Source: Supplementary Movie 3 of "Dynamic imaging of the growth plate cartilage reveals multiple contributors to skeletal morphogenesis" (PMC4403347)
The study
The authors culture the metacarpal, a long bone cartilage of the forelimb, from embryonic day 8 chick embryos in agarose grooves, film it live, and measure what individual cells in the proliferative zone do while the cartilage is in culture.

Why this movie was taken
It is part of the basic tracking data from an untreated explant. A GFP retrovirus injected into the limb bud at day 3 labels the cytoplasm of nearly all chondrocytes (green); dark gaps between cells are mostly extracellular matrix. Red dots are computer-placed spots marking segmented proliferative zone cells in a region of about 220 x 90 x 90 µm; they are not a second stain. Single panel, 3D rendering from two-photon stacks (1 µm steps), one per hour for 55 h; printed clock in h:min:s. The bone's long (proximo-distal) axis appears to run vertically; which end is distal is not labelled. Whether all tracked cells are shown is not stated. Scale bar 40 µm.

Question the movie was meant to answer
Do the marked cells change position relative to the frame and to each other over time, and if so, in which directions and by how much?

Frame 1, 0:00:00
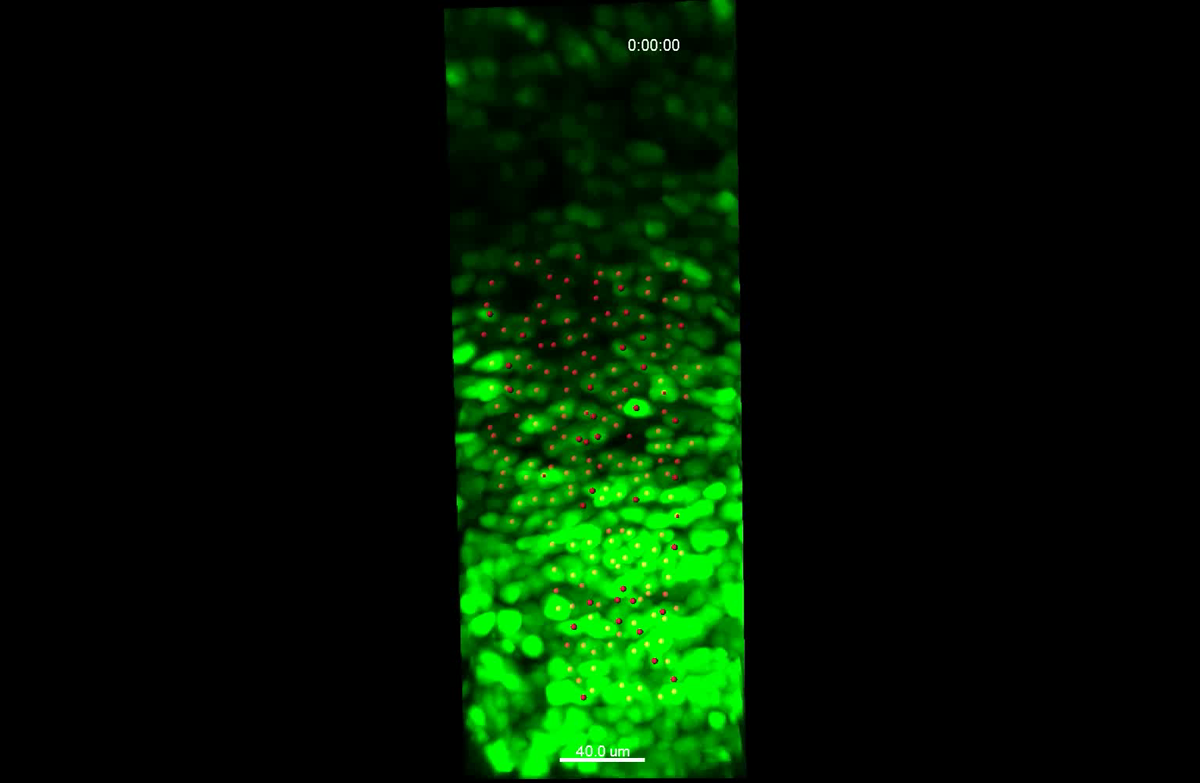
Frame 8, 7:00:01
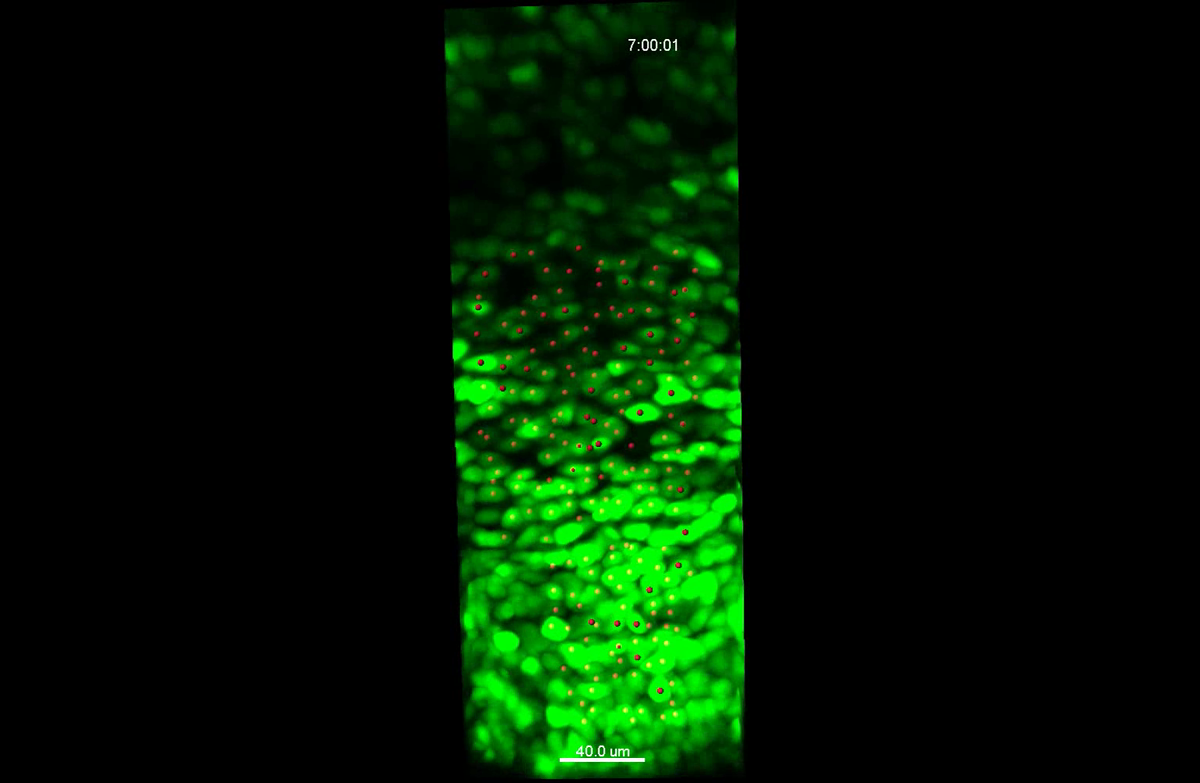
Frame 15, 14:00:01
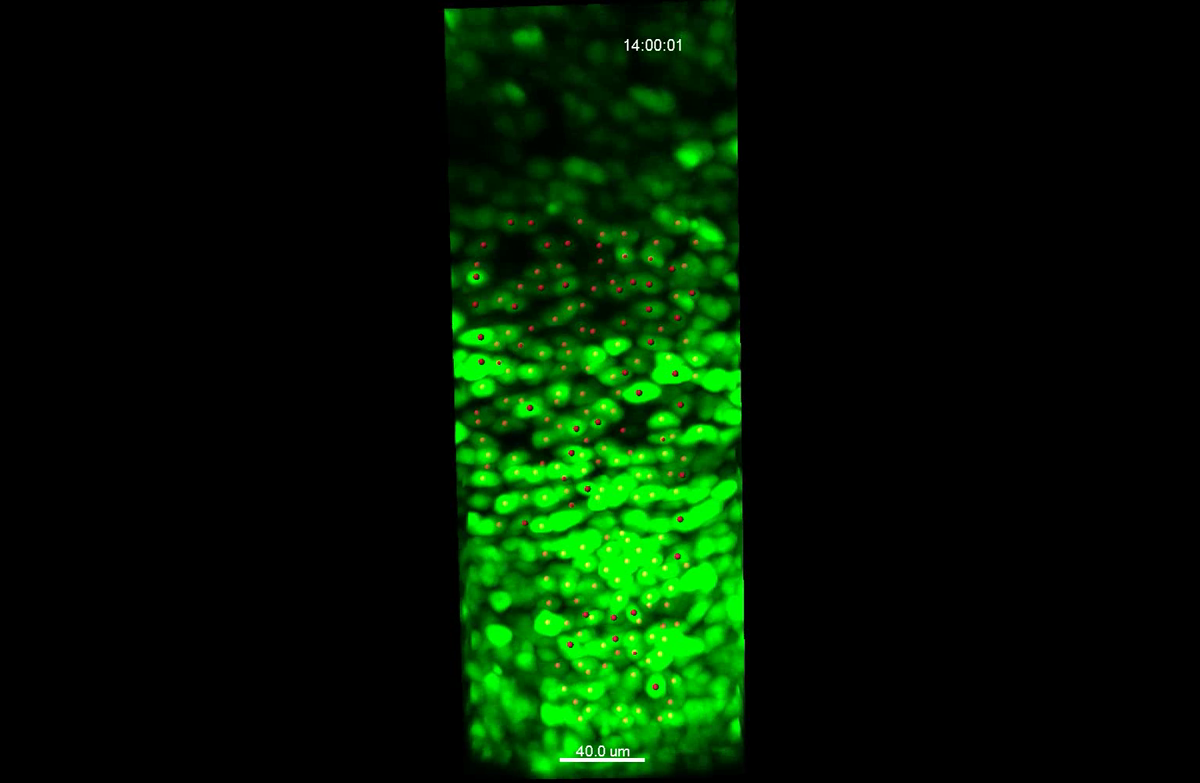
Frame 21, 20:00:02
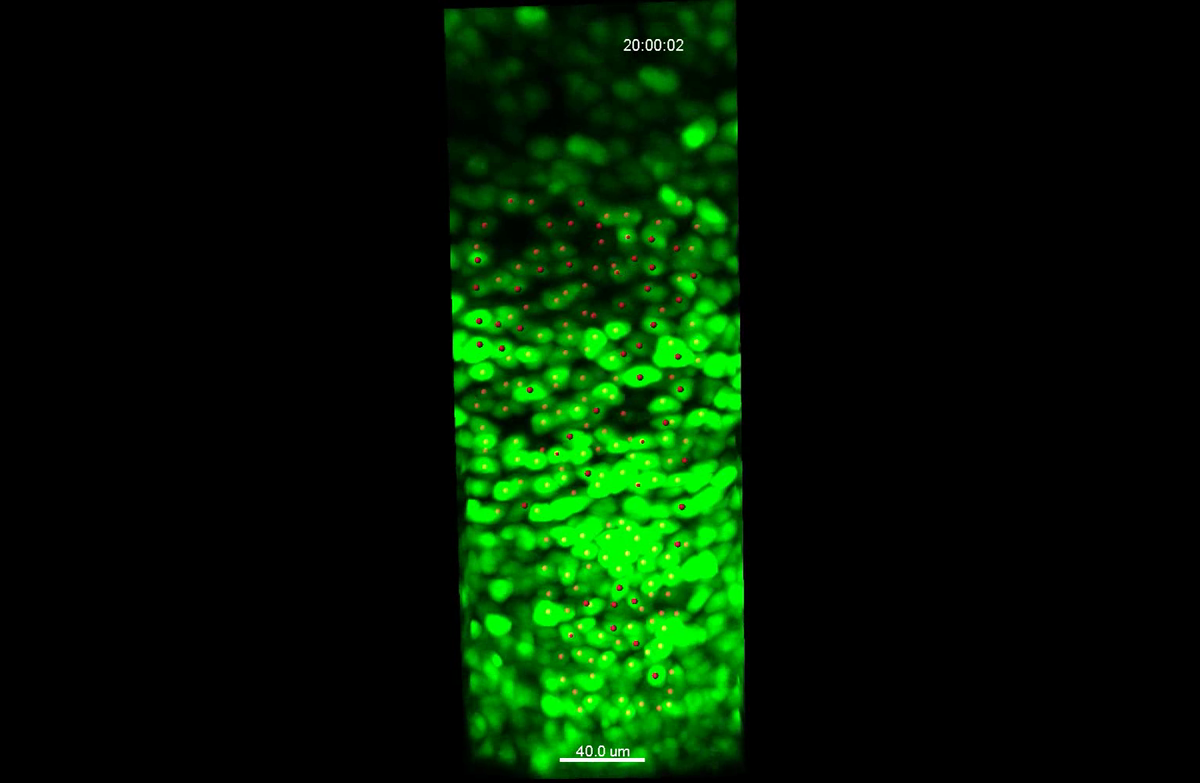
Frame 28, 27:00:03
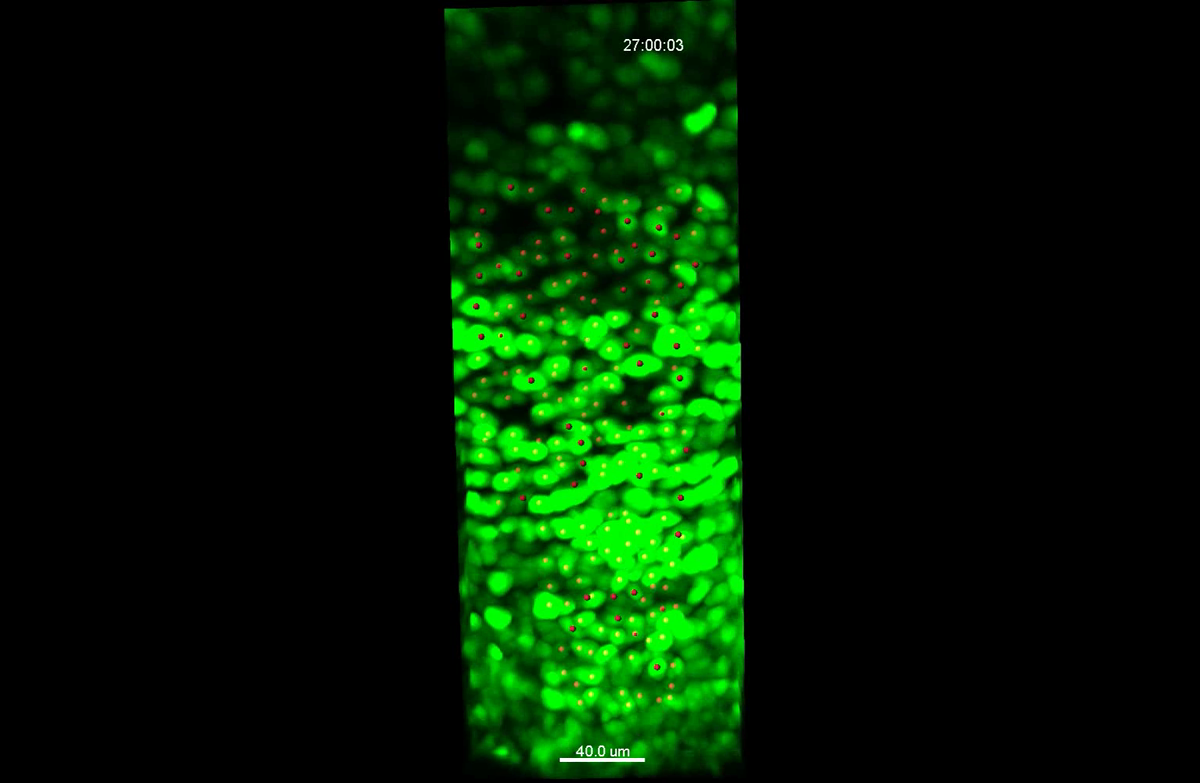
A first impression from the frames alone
Axial growth slows about fivefold in mid-culture and then recovers fully. From the notes' measurements, the marked length grows at about 2 µm/h to 14 h, about 0.4 µm/h at 20-34 h, and about 2 µm/h again by 52-55 h. Explants commonly decline in culture, so a full recovery is unexpected. Possible causes (inference) are recovery from dissection or medium shock, swelling followed by renewed matrix secretion, feedback from agarose confinement, or a slow physiological rhythm. The recovery coincides with faster shared drift, so tilt could contribute.

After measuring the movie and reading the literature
Cultured bone cartilage stretches, stalls, then stretches again
In one cultured chick bone rudiment, neighbouring cartilage cells move apart along the bone quickly for about 12 hours, almost stop for about 15 hours, then speed up again; the stall is real, its cause is untested, and the paper already plots it without discussing it.

As a chick metacarpal grows in culture, its cells are carried apart by expansion of the matrix and cells around them. The first reader saw that this spreading along the bone is fast, nearly stops in mid-culture, and resumes. That is correct for this explant. Local axial strain dips around 157 of 161 tracked cells, against 42 of 161 in simulated steady growth with the same tracking residuals. Tissue-wide it is 1.12 %/h over 0-12 h, 0.19 over 20-34 h and 0.88 over 50-55 h; green texture with spots filtered out gives 1.12, 0.20 and 0.90. 'Full' recovery is too strong: in µm/h it is complete, but the local strain rate regains its early value around only 38 of 161 cells.

The phases are not alike. For the first 6 h the tissue widens as much as it lengthens (1.073 v 1.078). In the stall neither axis does much. In the last phase it lengthens about three times faster than it widens.

The cause is untested; nothing in the paper varies temperature, medium, confinement or light. Tilt does not explain it: the paper's own 3D coordinates show the same y time course with small z displacements. I slightly prefer an early swelling-like expansion that runs out before axial growth gathers pace. Swelling is inferred, since water and new matrix are both dark in these images. A disturbed imaging run is nearly as likely: the paper's unimaged bones grow about 30-50% in 24 h, while the imaged bone took 55 h to grow 31%. Hindrance in the agarose groove stays open.

In the only independent explant, a quail filmed for 16 h, strain dips at 3-6 h around 97 of 105 nuclei, against 26 under steady growth. But the trough is several-fold earlier, spot-free texture shows only a two-fold dip, and the first phase shows no widening. Two explants of two species cannot settle whether this is a rule.

The source already plots the finding: the box-length curve of Fig. 4f rises, flattens at about 20-33 h and rises again, close to my values; Figs 2c, 3b and Supplementary Fig. 3c agree, 3b with a milder recovery. The text describes fastest matrix expansion in the first 10 h and two phases of displacement, but I found no sentence on the stall. The mouse live-imaging paper I opened (PMC6037772) covers 18 h and mentions none in the passages read. I score this as real, cause undetermined, and essentially already shown by its authors.

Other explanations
1. Run-specific culture or stage conditions (temperature, evaporation, medium, light), then recovery: about 33%. For: batches cultured off the microscope lengthen from about 1700 to 2250 µm, about 30%, in 24 h (Supp. Fig. 1d; Supp. Fig. 4c about 50%), whereas the imaged bone took 55 h for 31% and its marked zone had only about 19% at 24 h. The two trough times differ (20-34 h chick, about 3-6 h quail). No medium-change or temperature log. Against: unexposed half extended similarly, which argues against local light damage only.
2. Mechanical hindrance in the groove: about 15%. For: the zero-motion point lies inside the tracked zone at 0-8 h in chick and 6-10 h in quail, then moves out in chick. Against: agarose was removed around the ends; chick strain is highest, not lowest, while the point is inside.
3. Tilt or projection: about 2%. The paper's 3D coordinates give the same y course; total y and 3D displacement nearly coincide, z mostly within +/-20 µm (Fig. 2c,d). A 10% foreshortening from flat needs about 26 degrees, about 100 µm of depth.
4. Perspective zoom: about 2%. Late x and y rates differ 3-fold.
5. Irregular true frame interval under a nominal hourly clock: about 3%, not directly excluded.
6. Intrinsic rhythm: about 3%. One trough per record, at different times.

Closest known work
NEAREST: PMC4403347 (source; text read to about character 36,000, Methods included, plus figures): same explant, same curve in Figs 2c, 4f and S3c. Left as new: only the stated stall, strain rates with intervals and per-cell counts, and the isotropic-then-axial comparison with quail (the first-10-h x and y matrix expansion is already in its Discussion).
PMC6037772 (passages opened): two-photon imaging of mouse ulna growth plate, 18 h; areas 'gradually increased', growth 'linear' (may only mean along the axis); no stall in passages read; other species, shorter.
PMC5226350 (passages opened): mouse metatarsal culture, daily lengths; no stall in passages read; too coarse.
PMC4383569 (passages opened): chick femur, end-point length only.
PMC3817244 and PMC10444880 (not opened, abstract openings only): growth-plate circadian clocks; chondrocyte rotation in explants.

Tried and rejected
Tilt, perspective zoom, spot-tracking error and splicing were checked and set aside. Steady growth with the measured tracking residuals cannot give the counts.
Measurements against my reading: local recovery reaches the early rate around only 38 of 161 chick cells, so 'full recovery' is narrowed; recovery is uneven along the bone; the quail dip is only about 2-fold in spot-free texture; the quail shows no early widening; in Fig. 3b late recovery is mild; the imaged chick bone grew more slowly than unimaged batches, which lowers my preferred explanation from 55% to 40%.
A check returned nothing and is not used. Searches cover titles and abstracts only; older organ-culture papers may report such a stall.

